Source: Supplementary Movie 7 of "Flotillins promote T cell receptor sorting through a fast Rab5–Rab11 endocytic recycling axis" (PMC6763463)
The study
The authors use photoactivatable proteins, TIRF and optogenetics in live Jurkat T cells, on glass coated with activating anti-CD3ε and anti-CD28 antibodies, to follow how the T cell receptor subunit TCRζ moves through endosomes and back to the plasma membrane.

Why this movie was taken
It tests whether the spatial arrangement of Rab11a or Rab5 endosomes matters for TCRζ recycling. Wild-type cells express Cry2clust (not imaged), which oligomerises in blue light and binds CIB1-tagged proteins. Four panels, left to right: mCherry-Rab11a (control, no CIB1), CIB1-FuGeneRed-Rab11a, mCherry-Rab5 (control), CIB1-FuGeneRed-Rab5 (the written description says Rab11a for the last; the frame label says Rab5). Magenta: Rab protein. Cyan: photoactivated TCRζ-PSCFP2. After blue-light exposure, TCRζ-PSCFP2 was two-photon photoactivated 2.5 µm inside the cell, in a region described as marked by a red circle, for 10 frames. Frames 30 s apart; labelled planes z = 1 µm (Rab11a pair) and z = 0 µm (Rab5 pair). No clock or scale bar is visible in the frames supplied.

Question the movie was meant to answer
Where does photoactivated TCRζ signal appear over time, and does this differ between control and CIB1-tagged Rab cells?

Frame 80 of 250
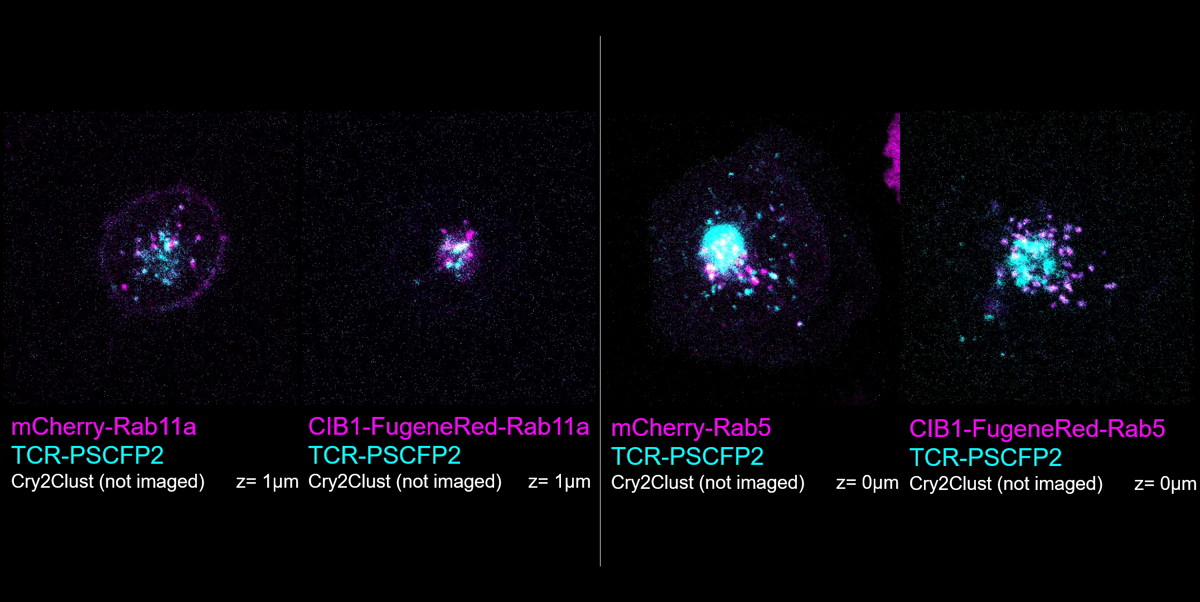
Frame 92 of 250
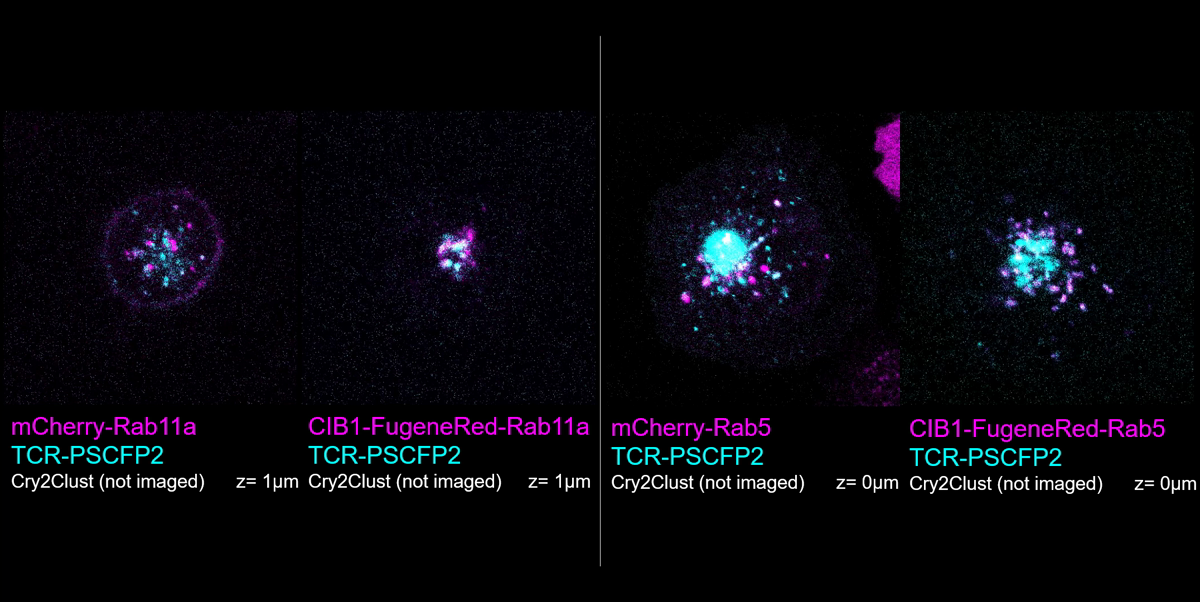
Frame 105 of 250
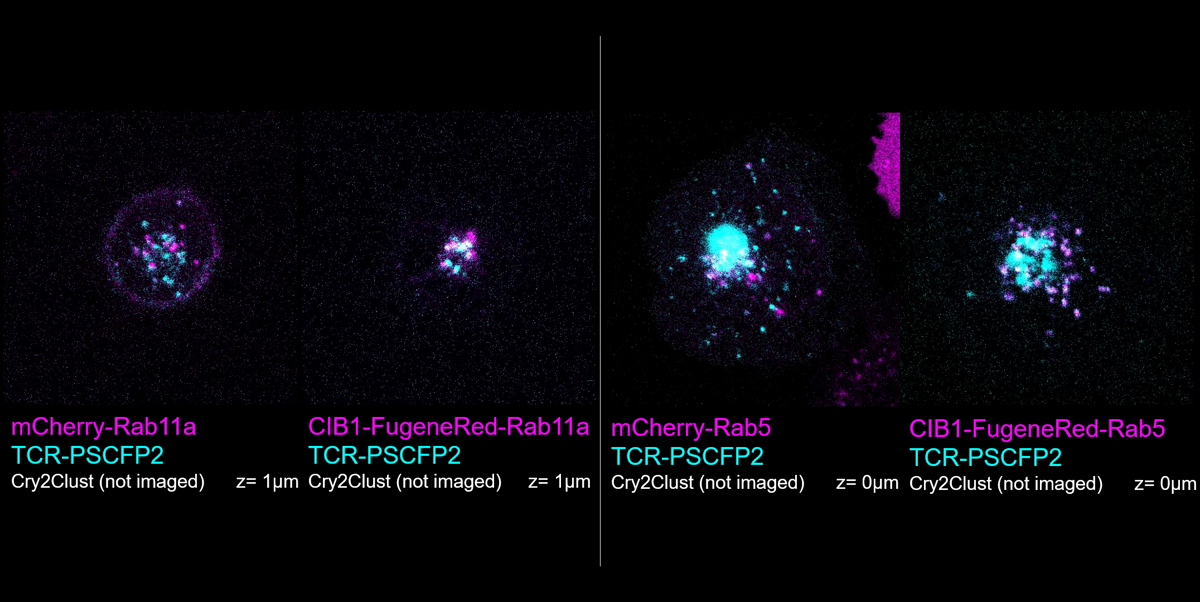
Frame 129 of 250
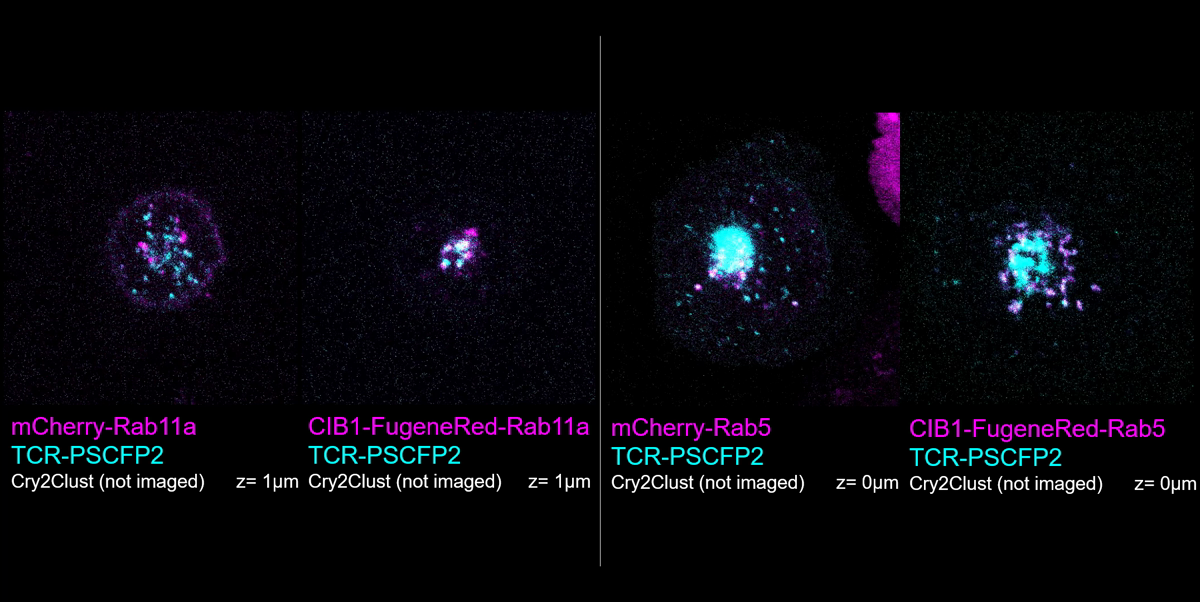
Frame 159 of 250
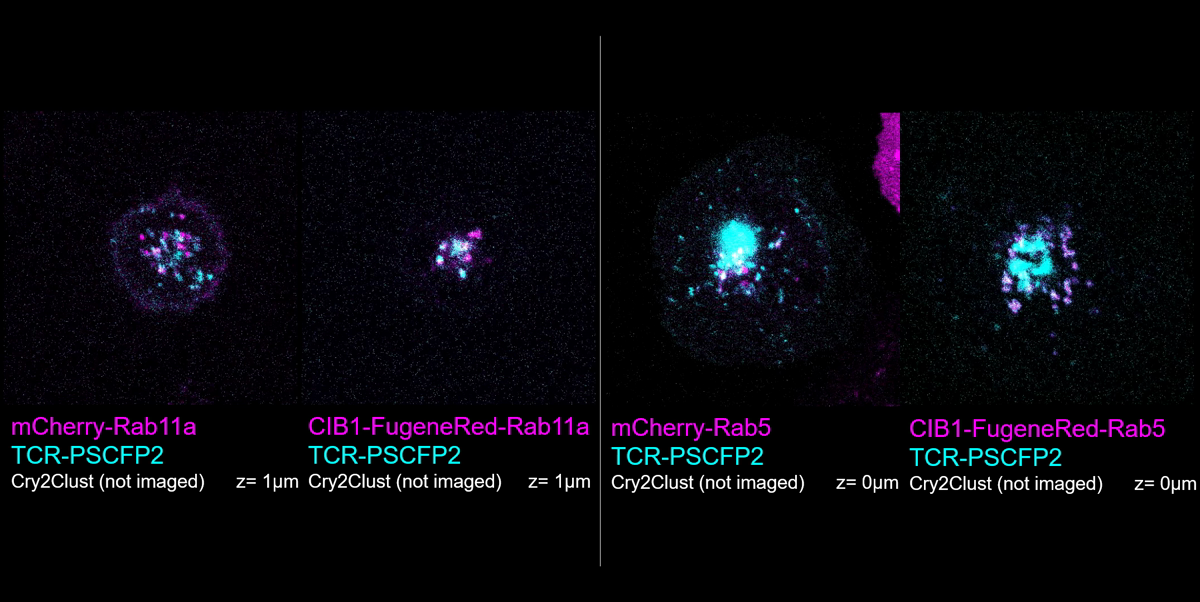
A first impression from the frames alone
Elongated TCRζ carriers recur on the same side of the pool, suggesting a preferred exit corridor. Seen: an elongated double-positive structure points away from the pool at frame 77. A thin beaded TCRζ process points the same way at frame 92. A double-positive body lies there at frame 112, an elongated one at frame 159 and a fainter one at 167. All fall in roughly the same sector, whereas the notes treat the frame 92 process as a single event. Established: tubular sorting endosomes and recycling carriers are often pulled along microtubules. Inference: the pool may have a stable exit site or microtubule bundle that is used repeatedly. Chance alignment is possible, because many spots lie on this side and images are about 30 s apart.

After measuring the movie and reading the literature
Receptor streaks show no proven exit corridor
In one T cell, streak-shaped receptor carriers appeared several times on one side of the receptor store, but counting all such streaks gave 7 of 47 on that side, about what chance gives, so a special exit route is not supported, though a weak one cannot be ruled out.

What could not be tested comes first. The corridor claim needs labelled microtubules and imaging of about a second or faster; this movie has neither. I could test only its main prediction, that elongated TCRζ objects favour the named side, and in this one cell the prediction was not met.

The objects exist. The 250 frames hold 31 distinct images of the mCherry-Rab5 cell, and the five cited structures lie in five of them. Four are clear in both TCRζ and Rab5; the fifth is faint. They sit 6 to 36 degrees above horizontal seen from the pool, and no matching streak is present in the neighbouring images.

Counted across the cell, radial double-positive elongated objects number 7 of 47 in the 0-60 degree sector, where about 8 are expected from all double-positive spots (p 0.77). Neighbouring lower sectors hold them in 11 and 14 of 30 images, against 7 of 30 here. Other definitions agree: 31 of 124 against 27 and 3 of 7 against 2. The filter recovers all five named objects.

Three results go against a flat dismissal. Among uncrowded objects the sector has 5 of 12, where 2.6 or 4.0 are expected depending on the null (p 0.09 or 0.36). Four added streaks would be detected only 29% of the time, eight 86%. And elongated objects do cluster in this cell (p 0.009), but at the lower right, -75 to -15 degrees, 22 of 47. Resident Rab5 endosomes crowd that side; that they cause the cluster is my inference.

In Movie 2, 0 of 3 TCRζ-PSCFP2 cells show directional clustering. In its Rab11a cell, thin processes leave the pool upwards in one image and downwards in a later one.

Figures 2, 5, S2 and S4 plot membrane signal, vesicle number, proximity and intensity, never streak direction. The nearest paper opened, PMC6605799, shows Golgi carriers reusing tracks at about 200 ms per image; PMC3091875 describes recycling tubules from early endosomes. Only a single exit side for TCRζ would be new, and it is unsupported.

So: real, short-lived, Rab5-positive TCRζ streaks in several directions in one cell. Whether they are tubules, moving vesicles or touching vesicles, and whether they leave the pool at all, is untested.

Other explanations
(1) A weak reusable exit site at 5-36 deg. For: five objects in about 30 deg, four of five within 24 deg of radial, uncrowded subset 5 of 12 (p 0.09). Against: 7 of 47 overall (p 0.77); 4 of 47 in the narrower 0-40 deg window (p 0.61); sector chosen after looking; 0 of 3 Movie 2 cells. About 0.1. (2) A different preferred side, the lower right (-75 to -15 deg, 22 of 47). For: significant free window, and a significant window also in the CIB1-Rab5 cell (p 0.013). Against: resident Rab5 endosomes sit there and adjacent blobs give line-filter hits; against double-positive spots significance depends on threshold (p 0.004 to 0.13). About 0.1. (3) Shape artefact: touching vesicles or a moving round vesicle smeared by the scan. For: beaded look at 92 and 159. Simultaneous two-channel scanning would keep both colours together, so it cannot be excluded. About 0.3 for some objects, compatible with the best explanation. (4) Repeated frames: excluded for these five. Probabilities of (1) and (2) compete with the best explanation; (3) overlaps it.

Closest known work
PMC6605799 (opened, passages), nearest: distinct carriers from the Golgi repeatedly use the same tracks towards focal adhesions, imaged at about 200 ms. Same: reuse of an exit track. Differs: Golgi cargo in HeLa cells, not TCRζ endosomes. PMC5665954 (opened, passages): RAB6 vesicles leave the Golgi at about 6.4 hotspots. PMC3091875 (opened, passages): recycled cargo leaves early endosomes in tubules that pinch off; same kind of elongated carrier, HeLa transferrin. PMC5913236 (opened, passages): the same group's TCRζ endocytic network; no directional exit in passages read. PMC6763463: source, opened. Left as new: only a claim of one exit side for TCRζ, which the count does not support.

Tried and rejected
Global-threshold segmentation: caught label text and missed the streak joined to the pool at 92, not used. Free 60 deg window scan: significant in the Rab5 control and the CIB1-Rab5 cell but not the Rab11a control (p 0.35) or three Movie 2 cells; in the Rab5 control it points to the lower right. Crowding-corrected test: 5 of 12, p 0.09 or 0.36 by null; not significant, image 92 is itself crowded by this measure. Radial fraction 0.53 of elongated against 0.44 of all spots: not tested, possibly biased by the pool edge, no claim.

